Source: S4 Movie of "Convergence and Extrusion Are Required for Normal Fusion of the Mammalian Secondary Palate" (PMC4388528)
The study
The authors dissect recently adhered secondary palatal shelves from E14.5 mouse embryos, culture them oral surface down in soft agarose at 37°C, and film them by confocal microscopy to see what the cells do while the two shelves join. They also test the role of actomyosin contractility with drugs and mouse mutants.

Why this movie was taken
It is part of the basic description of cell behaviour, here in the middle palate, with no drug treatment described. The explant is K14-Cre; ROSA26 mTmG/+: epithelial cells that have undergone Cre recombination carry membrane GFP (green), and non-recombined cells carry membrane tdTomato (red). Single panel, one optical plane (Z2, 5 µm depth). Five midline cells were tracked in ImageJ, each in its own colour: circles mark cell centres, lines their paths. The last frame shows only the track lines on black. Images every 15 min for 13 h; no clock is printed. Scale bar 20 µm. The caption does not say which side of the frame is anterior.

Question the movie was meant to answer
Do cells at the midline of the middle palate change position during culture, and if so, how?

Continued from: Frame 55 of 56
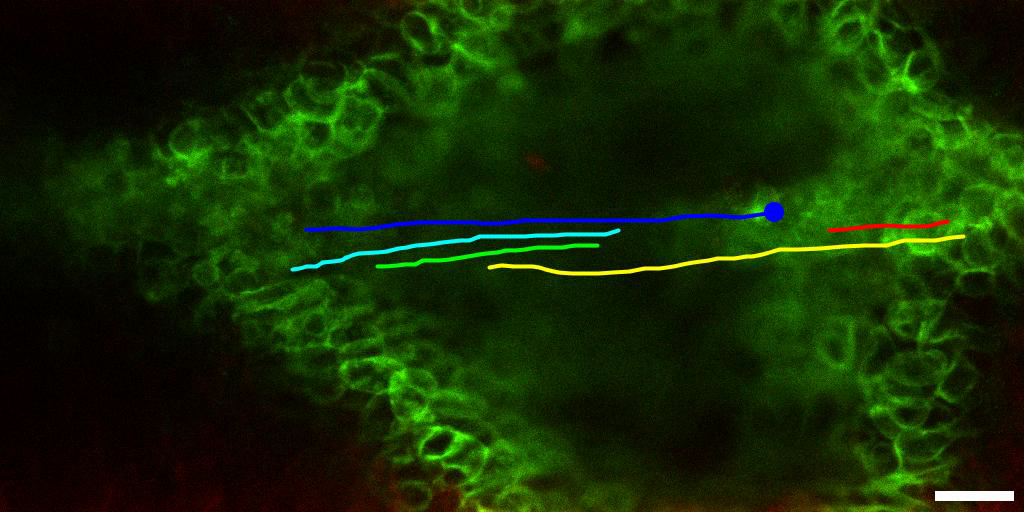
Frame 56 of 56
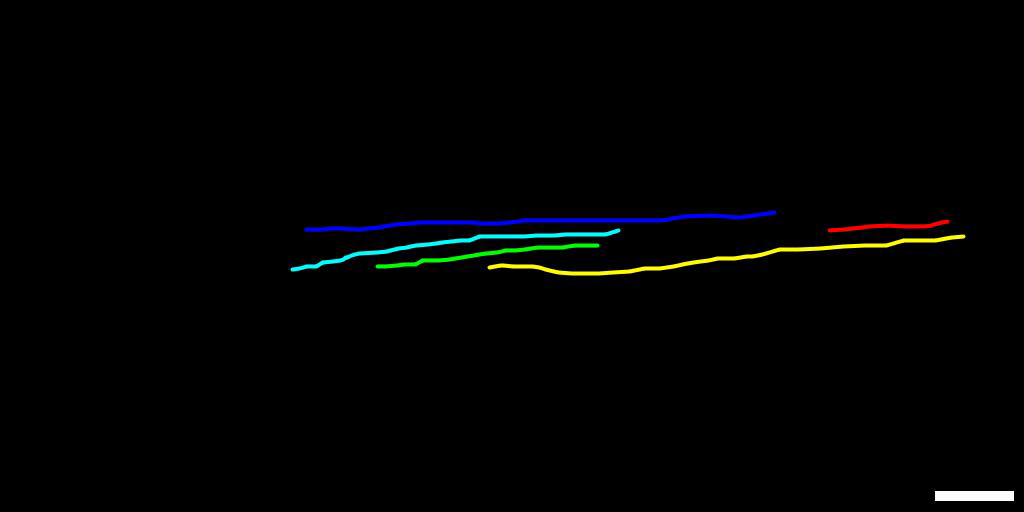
The tissue is not shown in this final frame, but the paths answer the question: midline epithelial cells do change position, travelling far along the seam, all toward the same end. The lead and fourth cells cover about 120 µm each, roughly a dozen cell diameters, in 9.5 and 7 hours. The rear cell covers about 83 µm, the middle 56 µm and the fifth 30 µm, over shorter tracking periods. Average speeds are roughly 10-17 µm per hour. The flanking epithelium never moved more than a few micrometres lengthwise per hour, so drift accounts for only a small part.

The paths never cross, and sideways shifts are only about 2-10 µm, as expected for a coherent stream rather than independently wandering cells. Most paths lean the same way sideways, as did much of the flanking epithelium, so this lean is largely shared tissue movement. The rear and fourth cells' paths seem to draw together, but the two passed there at different times. Compared at the same moments, their sideways separation fell only from about 4 to 2 µm, which is weak evidence for a narrowing stream.

Because this is a single plane, movement toward the oral or nasal surface is unmeasured. Intercalation, extrusion, death and actomyosin pulling remain unproven, and track ends do not reveal fates.

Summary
In secondary palate fusion, the midline epithelium shared by the two adhered shelves must be removed so that their mesenchyme can join. Here that epithelium, marked by K14-Cre membrane GFP, streams along the seam while the oral epithelium on either side closes toward it. For the first 2 h the explant drifts about 16 µm lengthwise and comes into focus, probably because the tissue rises or flattens. From about 2.25 h, three tracked cells advance along the seam, against the last of that drift, at first near 8 µm per hour with steady spacing. Over the next 8 h the two flanks approach each other by roughly 20-25 µm behind and beside the tracked cells; behind them they meet in a strip that narrows from about 54 to 25 µm. From about 4 h the tracked cells' speeds diverge: gaps open and close, so the tissue stretches and crowds locally. Two more cells, tracked from 6.5 and 8.5 h, move the same way. The lead cell accelerates before 10.5 h, then slows near the far rim, where its track ends after 11.75 h. The fourth cell follows until about 13.5 h, while GFP-bearing tissue shortens from behind and broadens at the rim. Cell fates and the force source remain unseen.

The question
Yes: midline cells change position, travelling along the seam toward one end. The movie answers this clearly for the tracked cells in this plane. Comparing frames 11, 26 and 43 shows the advance, and frame 56 shows five uncrossed, nearly parallel paths of about 30-120 µm, averaging 10-17 µm per hour. Flanking cells move only a few micrometres per hour lengthwise, sometimes the opposite way, so drift cannot explain the paths. How the cells move is answered only partly: the flow looks collective, but blurred membranes leave crawling, pulling, pushing and intercalation unresolved. Anterior-posterior direction, oral-nasal movement and the behaviour of untracked cells are not established.

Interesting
1. The flanks converge on the midline while midline cells leave lengthwise (frames 11-43), as if narrowing across the seam displaced cells along it. Later work by related methods describes seam cells streaming collectively, there toward the oral and nasal surfaces, with contracting actin cables along their edges (PMC9188751). I am fairly sure of the convergence, less of how much is tissue rising through the plane, and unsure that it drives the flow. Volumetric imaging, and local inhibition of contractility in the flanks, would test this.

2. Spacing between tracked cells widens and shrinks at different places and times (frames 16-43). Tension or resistance may pass through a coupled epithelium. I am fairly sure of the spacing changes, unsure of the cause. Mosaic labelling with volumetric tracking would separate stretching from intercalation; laser cuts ahead of or behind cells would test pulling and pushing.

3. GFP-bearing tissue shortens and widens at the far rim late on (frames 50-55), perhaps a collecting site, and bright GFP bodies fragment and are carried with the stream (frames 21-43), perhaps dying or extruded cells. Confidence is moderate for accumulation, low for fate and for the bodies' origin. Photoconverting midline cells, imaging the full depth and adding a live caspase reporter would show where they go and whether loss accompanies flow.

